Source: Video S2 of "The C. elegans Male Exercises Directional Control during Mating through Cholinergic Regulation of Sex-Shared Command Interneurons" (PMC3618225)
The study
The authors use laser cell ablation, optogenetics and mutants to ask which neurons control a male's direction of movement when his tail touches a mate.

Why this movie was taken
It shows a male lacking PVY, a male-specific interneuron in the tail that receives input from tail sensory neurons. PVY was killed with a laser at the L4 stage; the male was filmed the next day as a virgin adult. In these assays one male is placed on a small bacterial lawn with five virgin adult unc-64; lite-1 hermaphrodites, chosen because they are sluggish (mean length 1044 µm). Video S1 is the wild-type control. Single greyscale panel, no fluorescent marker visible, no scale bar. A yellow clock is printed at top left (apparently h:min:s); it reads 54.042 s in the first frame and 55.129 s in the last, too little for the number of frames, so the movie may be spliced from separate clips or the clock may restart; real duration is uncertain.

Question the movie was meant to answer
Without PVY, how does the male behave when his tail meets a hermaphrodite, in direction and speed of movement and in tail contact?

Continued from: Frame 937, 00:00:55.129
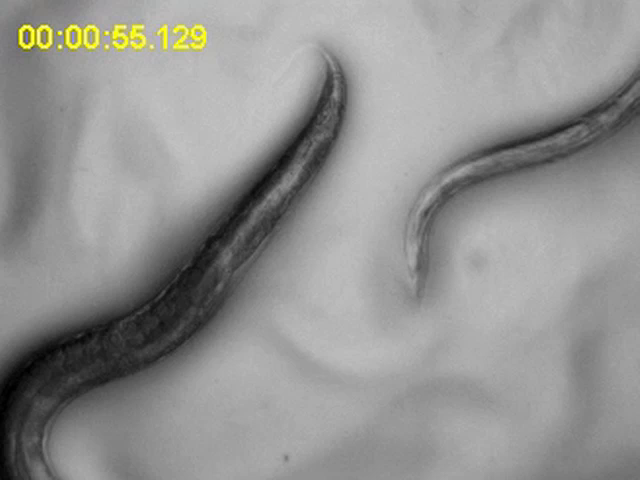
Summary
In a mating male, tail rays touching a mate normally drive backward movement. PVY, which receives ray input and strongly contacts AVA, is well placed to sustain this drive, while ventral curling keeps the tail applied.

In the first bout (clock 54.0–59.7 s), the PVY-ablated male touched a mate but crawled forward, and his tail then lifted off. The movie then cut to a second bout (32.6–55.1 s). Here the male backed at about 60–70 µm/s until about 35.1 s, then stalled for about 3.5 s beside the front of the hermaphrodite's intestine. He crept on very roughly 15 µm, stalled again, and at about 44.8–45.9 s lunged some 90 µm to lie beside her pharynx. From about 45.9 s he moved forward, detached near 50.9 s and left the field. A pale worm that then slid through the field's edge, its fan-like end trailing, is probably this male crawling on; no recontact appears.

Probably, residual ray input reaches AVA too weakly to hold off AVB-driven forward movement. No neural activity was recorded.

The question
Partly answered. Without PVY, tail contact was followed by forward movement in one bout (54.042–59.658). In the other it was followed by uneven backing (32.607–35.143), stalls and creeping (35.505–43.777), a brief burst, and then forward movement (47.340–50.903). Including stalls, net backing averaged very roughly 20–25 µm/s. The fan stayed at her flank through the stalls, and visible separation came after forward movement began in both bouts. Reversal is therefore possible but slow and poorly sustained.

The wild-type male of Video S1 backs from his mate's mid-body to her head in about 2 s at very roughly 250–350 µm/s, without a visible stall, and then turns. The ablated male is slower than that even in his burst. The movie cannot show how large the defect is across animals: it has two bouts, possibly from one male, set against one control, with speeds scaled from anatomy and mean body length, and ablation cannot be verified here.

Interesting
1. The lunge at 44.8–45.9 s peaked near 100 µm/s, faster than his earlier backing but about a third of the control's speed, whereas he left his mate forward at perhaps 200 µm/s. The muscles can therefore move him quickly, and the deficit looks specific to reversal drive, in strength as well as persistence. Males lacking PHD neurons, which synapse onto PVY and PVX, also switch direction often while scanning (PMC7609048). I am fairly sure of the event but less sure of the cause. Imaging calcium in AVA and AVB during contact, with and without PVY, would test whether AVA activity is weak, intermittent or both.

2. The fan stayed at her flank through seconds-long stalls, so tail posture may be controlled partly separately from reversal. The apposition is clear, but ray pressure is unseen and surface tension could help hold the tail. Imaging male diagonal muscles, or silencing them during stalls, would separate active curling from passive adhesion.

3. Her head bends and tailward shift overlapped with his stalls and restarts, so mate movement may alter ray input or friction. This is weak evidence, from one bout, and she also backed up after he had gone. Pairing ablated and control males with immobilised mates, or moving a mate by set amounts, would test it.

